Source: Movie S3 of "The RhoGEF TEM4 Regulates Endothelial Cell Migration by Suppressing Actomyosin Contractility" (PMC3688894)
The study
The authors use shRNA to lower TEM4, a guanine nucleotide exchange factor for Rho GTPases, or the GTPase RhoC, in primary human umbilical vein endothelial cells (HUVECs), and examine cell migration, the actin cytoskeleton and adhesions.

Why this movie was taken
RhoC had earlier been identified as a target of TEM4, so the authors filmed RhoC-depleted cells as part of a single-cell tracking assay; control-shRNA and TEM4-shRNA cells are in separate movies. The HUVECs were infected with lentivirus encoding RhoC shRNA and plated sparsely on gelatin. Single panel, greyscale transmitted light (the caption says bright field, the methods say 20x phase), with no fluorescent marker shown. Stated recording: 2.5 h, one frame every 5 min. This file has only 16 frames, fewer than that would give, so the real interval between its frames is uncertain. No clock is printed. Scale bar 10 µm.

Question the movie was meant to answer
How do individual endothelial cells with reduced RhoC move over time, and what paths do they take?

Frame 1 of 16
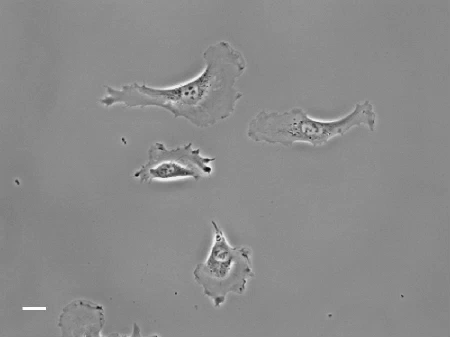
These sparsely plated endothelial cells are gripping gelatin as individuals, with almost no neighbour contact to guide them, so each must set its own front and rear. In migrating cells generally, Rac-driven branched actin pushes out a thin lamellipodium, integrin adhesions anchor it, and Rho-driven actomyosin contraction pulls the body forward and frees the tail. RhoC, normally activated in part by TEM4, belongs to that Rho arm. It has also been linked in other cells to confining protrusion at the edge, so its depletion could alter speed, tail release or steering. The movie probes how such cells move and what paths they take.

Most cells already look polarized. The uppermost cell spreads a broad, flat lamella opposite a long tail, and its neighbour has a similar sheet-and-tail form. The lowest complete cell holds its nucleus near a narrow, tapered end, with a wide lamella fanning out on the other side. The smaller cell between them keeps its thick body along one smooth, bright-haloed edge, facing a lamella with dense, phase-dark tips that are probably ruffles or folded retracting edge. These shapes suggest directions of travel, but one frame cannot show movement, and without the control no feature can be assigned to RhoC loss.

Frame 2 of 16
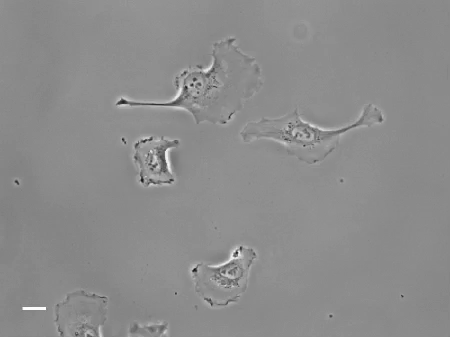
The cells are still contracting and pulling in their rears despite RhoC depletion, so other Rho signalling (probably RhoA) or residual RhoC must suffice for actomyosin to shorten a tail. The lowest complete cell has withdrawn its tapered tail, leaving a concave rear, and its nucleus has shifted about 8 µm toward a lamella whose front edge barely advanced. The uppermost cell has drawn its broad tail into a taut strand while its lamella moved forward. The tail's tip slid inward by about 7 µm before holding again on a small dark foot, so its rear adhesions slip under tension without releasing. A small ruffling lobe has appeared beside the nucleus, well behind the front.

Steering is less settled. The small cell has withdrawn its dark-tipped projections and rotated its axis by roughly a quarter turn, so its first lamella did not predict its path. The upper cell's neighbour has grown a side lobe while its two ends moved farther apart, perhaps because competing protrusions are pulling against each other. Extra protrusions would fit poor confinement of Rac activity, but control endothelial cells make them too.

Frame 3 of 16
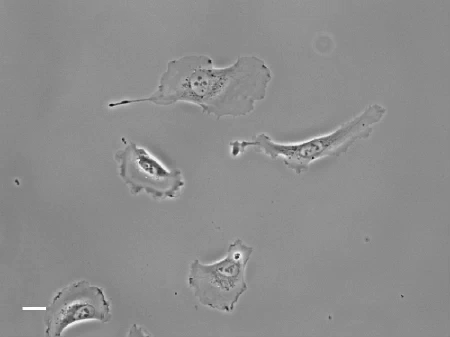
The RhoC-depleted cells keep changing which edge leads, and multiple fronts have different outcomes. In the uppermost cell the small ruffling lobe has grown into a second broad lamella, while the original sheet advanced on its far side and lost its upper corner. A concave, probably actomyosin-tensioned edge separates them; with the tail still attached, the nucleus has barely moved.

Its neighbour is instead settling the competition: the end facing the upper cell has collapsed into a thin strand with a thick knob and the opposite arm has broadened. Its nucleus moved about 8 µm sideways, toward the flank that had grown the side lobe. The lobe shrank partly because the body moved into it, so it seems to have steered the cell before fading. No contact between the two cells is visible, so this looks like internal competition, probably for Rac activity or membrane.

The small cell has turned again, its ruffling lamella and thick rear keeping their opposition. The lower-left cell shows persistence: a crescent front advanced and the nucleus followed, above a smooth concave rear. Polarity and contraction therefore still work; whether switching is excessive needs the control.

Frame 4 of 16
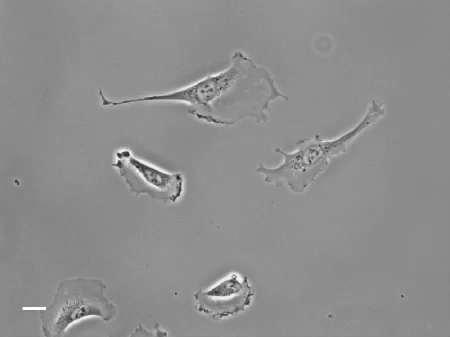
The RhoC-depleted cells are mostly resolving their shape by contraction, which again argues that the remaining Rho signalling can drive actomyosin. The lowest complete cell has pulled in its rear lobe and drawn its body up into a thick, bright-haloed wedge. Its nucleus moved toward the lamella while the front gained only a little ground, so this step came mainly from the rear.

The uppermost cell has lost the second lamella beside its nucleus, leaving a tapered body between one remaining front and a longer tail. The tail refilled with cytoplasm and its tip crept outward by about 3–5 µm, ending in a bent spur, so this rear can still extend. The front now has concave, spiked margins, probably edge retracting between adhesions, so winning the competition has not brought fast advance.

Its neighbour corrects my last note: the strand and knob are gone, but that end has re-spread into a pointed, multi-lobed lamella while the opposite arm narrowed. Its nucleus barely moved, so the switch cost it distance. The small cell keeps its straight rear, and the lower-left cell its persistent broad front.

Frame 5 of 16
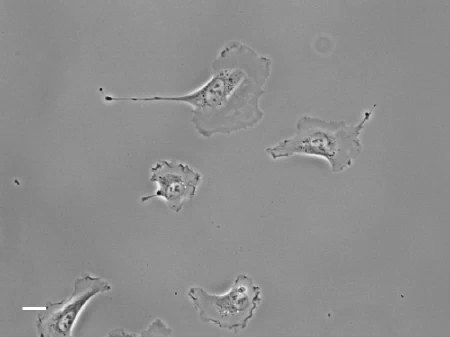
The RhoC-depleted cells are now re-spreading, and several are changing direction. The small cell has reversed: its long-standing straight rear has become a ruffled lamella and its old front has collapsed to a thin, knobbed strand. Its nucleus moved about 9 µm, away from that strand but mostly along the cell's long axis, so the body has not yet lined up with the new front. Reversal probably needs Rac activity rebuilt at the old rear and contraction at the old front, so front and rear remain separable but their positions are unstable. The lowest complete cell has flattened its thick wedge, with a fainter halo, and advanced modestly.

The uppermost cell re-spread its spiked front sideways. Its nucleus followed, and its thinning tail slipped inward again, leaving a speck where its spur had been, probably torn adhesion or membrane residue. Its neighbour switched again, shrinking its long arm to a knobbed strand and tapering its lobed end while a new lamella spread between them.

The lower-left cell weakens my earlier reading of persistence: its crescent front has narrowed and its nucleus moved back. Whether this turning is excessive still needs the control.

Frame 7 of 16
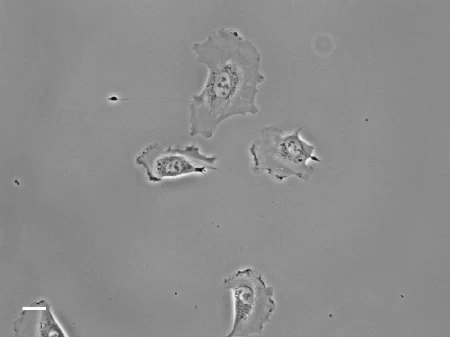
The uppermost RhoC-depleted cell has finally given up its tail: cytoplasm drained back into the body, leaving a knob near the old anchor and a hair-thin thread, probably a membrane retraction fibre. The distal adhesion evidently outlasted the contraction that emptied the tail, so slow release could lie in adhesion turnover rather than in a lack of force. Release bought little travel: the old front did not advance, and the cell spread into opposing lobes across its former tail axis, its nucleus shifting only a few micrometres.

The neighbour first held lamellae at both ends, then collapsed one to a dark knob; its nucleus then moved roughly 9 µm toward the surviving broad lamella. Its end-to-end competition can thus resolve into real displacement. The small cell kept its reversed direction, its nucleus moving about 10 µm behind a ruffling front while a smooth contracted rear re-formed.

The lowest complete cell withdrew its side lobe and rotated its straight rear, reorienting with little net movement. The lower-left cell also retracted its long arm, so contraction remains widespread.

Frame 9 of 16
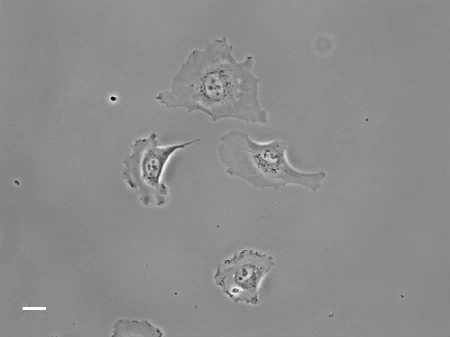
The RhoC-depleted cells are moving mainly by relocating their rears, so steering and displacement are coupled. In the small cell the smooth contracted rear swung about a quarter turn, and the nucleus moved roughly 9 µm toward a new crescent lamella while the tail thinned to a strand. The lowest complete cell withdrew its tail and spread ruffling lamella over its former rear, as a new concave rear formed on the opposite side; its nucleus advanced about 8 µm.

The neighbour's nucleus moved another 10 µm or so, then stalled while its front kept spreading, perhaps held by the arm that re-extended where its knob had been.

I called the uppermost cell's tail given up too early: it first pushed a lamella back along the thread, suggesting that residual attachments guide re-spreading. The thread then disappeared, leaving the knob isolated, and the lamella broadened into a new corner. Competing corners probably explain why its nucleus gained only about 4 µm.

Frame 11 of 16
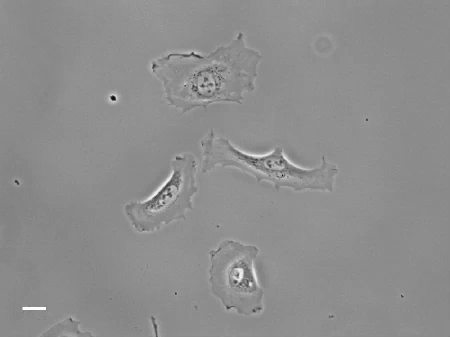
The RhoC-depleted cells now show that swapping front and rear can still produce real travel, while holding two fronts costs it. The small cell reversed again: its thin tail was absorbed, lamella spread from the former concave rear, and its old crescent front collapsed into dark points before becoming a straight, contracted rear. Its nucleus moved about 15 µm, so front retraction and rear spreading must be coordinated, probably by exchanging Rac and contractile zones.

The neighbour supports the tug-of-war reading: both ends extended and the body narrowed under tense, concave edges, yet its nucleus moved only about 3 µm. Its end nearer the small cell now lies about 3 µm from that cell's lamella, without visible contact.

The uppermost cell withdrew the corner over its old tail while another margin folded into a ruffle, gaining about 4 µm. The lowest complete cell kept its rear and flattened its ruffles into broader lamella. Bright inclusions lie beside its nucleus; a similar dark-cored one was visible in the first frame and in several since. That favours a long-lived vacuole or engulfed debris, perhaps carried along as the cell turned, over a newly formed macropinosome.

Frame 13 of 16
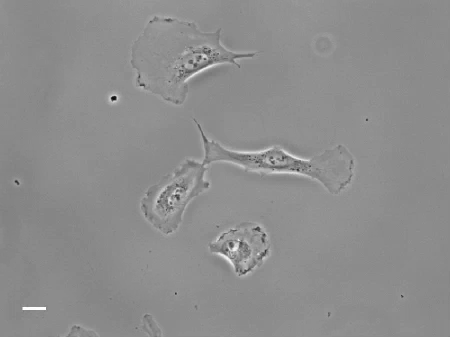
The RhoC-depleted cells now meet: the small cell and its neighbour are joined by a thin bridge, and the small cell has reversed again. It first contracted into a thick, bright-haloed body with crumpled margins, keeping some lamella on the contact side. It then re-spread over its former rear and away from the neighbour, and a concave edge replaced its old front. That resembles contact inhibition of locomotion, but the cell reversed earlier without contact, and its nucleus moved only about 3 µm. The bridge's persistence suggests adhesion, possibly cadherin-based.

The neighbour's contacting end narrowed as its far end fanned out, yet its nucleus stayed put, probably held by this anchorage.

The uppermost cell settled on one front: a broad crescent lamella opposite a concave rear and a forked, retracting tail, and its nucleus advanced about 11 µm. The lowest complete cell thickened, then swung its rear and spread ruffles over the old one, moving about 10 µm. Contraction before re-spreading thus recurs as a way of turning.

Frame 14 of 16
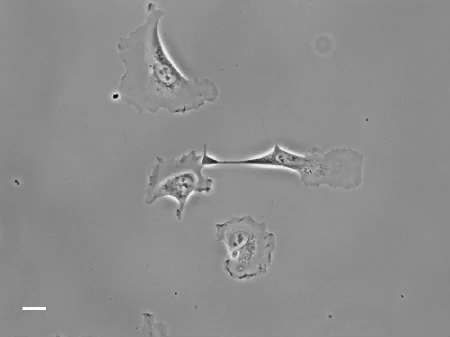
The neighbour is turning its contacting end into a tail. Its cytoplasm drained toward the body, leaving a taut strand and a small triangular foot still beside the small cell, while the far lamella broadened and the nucleus moved about 4 µm toward it. The foot probably holds through matrix adhesion, cell-cell adhesion or both, so its anchorage slows travel rather than blocking it, as I had implied.

The small cell weakens the contact-inhibition reading: its nucleus moved about 6 µm back toward the contact as its opposite end contracted to a pointed tail between concave edges. Traction from the neighbour could help, but the cell's own lamella could too.

The uppermost cell absorbed its forked tail and spread lamella over its former concave rear, while a tense new rear formed where the tail had been. Its nucleus travelled about 15 µm, so even a rear swap accompanied fast movement. Its lamella has now reached the knob its first tail left behind. The knob, still since frame 9, shifted about 1 µm toward the cell, so the edge has probably caught it. The lowest complete cell spread over its concave rear, becoming less polarized with little displacement.

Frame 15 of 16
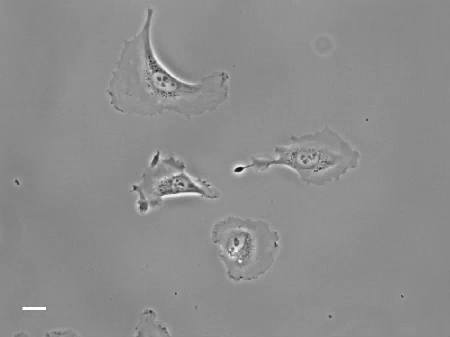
The neighbour has broken its link to the small cell, and its nucleus moved about 10 µm away although its leading edge hardly advanced. The body therefore moved into lamella that was already spread. This strengthens the view that the trailing foot was the brake: released tension probably let the body re-spread sideways. The foot has shrunk to a dark, haloed knob about 14 µm closer to where the body was, so adhesion was lost and RhoC-depleted cells can still release a tail. A small lamella along the strand shows that this rear is not fully protrusion-free.

The small cell did not recoil as a whole. Its pointed tail merged into one straight contracted rear, a lobe extended slightly toward the departed neighbour, and margins on the far side collapsed into knobs, while its nucleus shifted only about 3 µm.

The uppermost cell widened both ends of its crescent around a tense rear, gaining about 4 µm. Its lamella now covers the place where its old tail knob lay, and the knob is no longer visible: it may have been taken in, flattened or knocked loose. The lowest complete cell flattened its ruffles into an almost rounded lamella and barely moved, consistent with uniform spreading giving no net direction.

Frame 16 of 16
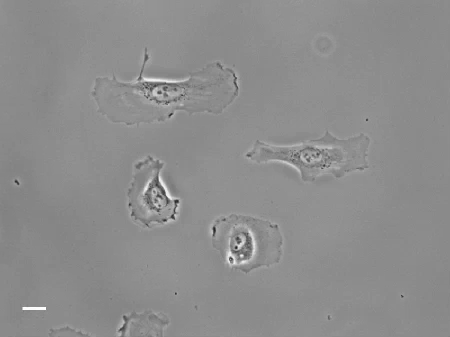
The RhoC-depleted cells end as they began, able to contract but not holding one direction for long. The small cell moved furthest: it withdrew the lobe facing its departed neighbour, spread lamella over its straight rear and collapsed knobs, and formed a concave rear on the neighbour's side. Its nucleus travelled about 11 µm away, but its earlier reversals without contact leave a contact response unproven.

The neighbour absorbed its trailing knob and re-spread the strand into a broad lobe, so releasing the tail did not settle its polarity. Its far front gained about 4 µm and its nucleus only about 2 µm, fitting renewed competition between ends.

The uppermost cell pulled in its long horn, leaving a thin strand, while opposing lamellae lengthened along a tense rear; its nucleus gained about 5 µm. The lowest complete cell's body thickened within its lamella, almost in place.

Overall, turning paths come from repeated front–rear exchange; blaming RhoC loss requires the control tracks.

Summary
An endothelial cell moves when actin-driven lamella, typically Rac-dependent, spreads at one edge while actomyosin contraction and adhesion release withdraw another. Both halves work in these RhoC-depleted cells, but their positions keep exchanging. The companion control and TEM4 movies have 31 frames for 2.5 h, so this file probably keeps every second frame, about 10 min apart; it prints no clock to confirm this. In frames 1–4 (0–30 min) the uppermost cell thinned its tail to a strand and the lowest complete cell contracted into a wedge. By frame 9 (about 80 min) the uppermost cell had released its tail, leaving an isolated knob, and had spread into competing corners. The neighbour travelled toward the small cell and was joined to it by a thin bridge by frame 12 (about 110 min). It emptied that end into a tail, broke the link by frame 15 (about 140 min) and withdrew. At frame 16 (about 150 min) the uppermost cell and neighbour held opposing protrusions, the small cell was polarized and the lowest cell nearly rounded. Residual RhoC or other Rho signalling evidently supports contraction. RhoA is a likely candidate: in HUVECs its transcript is second only to RhoC's among the Rho GTPases measured [PMC4857094].

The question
The movie answers it for four complete cells, which are motile but take turning, looping or out-and-back paths. Followed by their nuclei frame by frame, each ended only about 9–13 µm from its start after travelling about 55–86 µm, a net-to-path ratio near 0.14–0.22. The uppermost cell looped (frames 9–16), the neighbour went out and returned (frames 4–9, then 13–16), the small cell reversed repeatedly (frames 5, 11, 13), and the lowest cell moved off and back. Three cells in the control movie, sampled every 10 min, travelled about 95–102 µm and ended 30–62 µm away, with ratios of 0.31–0.61. They also made thin tails, side lobes and turns, so no single shape marks RhoC loss; what differs is how much direction survives. The contrast fits poorer persistence, but it rests on few cells and on the uncertain interval: one control cell was only about 4 µm from its start after 70 min. Knockdown level is not shown.

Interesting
First, the uppermost cell left a knob that stayed put until its own lamella touched it at frame 14, shifting it about 1 µm, and it was gone at frame 15 once lamella covered the site. The cell may have recaptured its own remnant; in other cells, vesicles left on retraction fibres can be taken up by surrounding cells [PMC9023195]. Confidence is high for contact and disappearance, low for uptake; detachment is possible. Membrane and integrin labels with faster imaging would test it.

Second, the small and lowest cells both thickened before re-spreading (frames 4–5 and 12–13), in most cases on a new side. Contraction may erase the old polarity, though other turns happened without visible thickening (frames 9–11 and 13–14). Confidence is moderate for the pattern, low for the cause. Rac and RhoA biosensors, with acute myosin inhibition, would show whether contraction comes first and is needed.

Third, the neighbour's contacting end became a tail, while the small cell briefly moved back toward it (frames 13–15). Contact might redirect polarity unequally, or the bridge might simply act as an anchor. Confidence is low, from one encounter. VE-cadherin imaging or blocking across many collisions, compared with controls, would separate these.

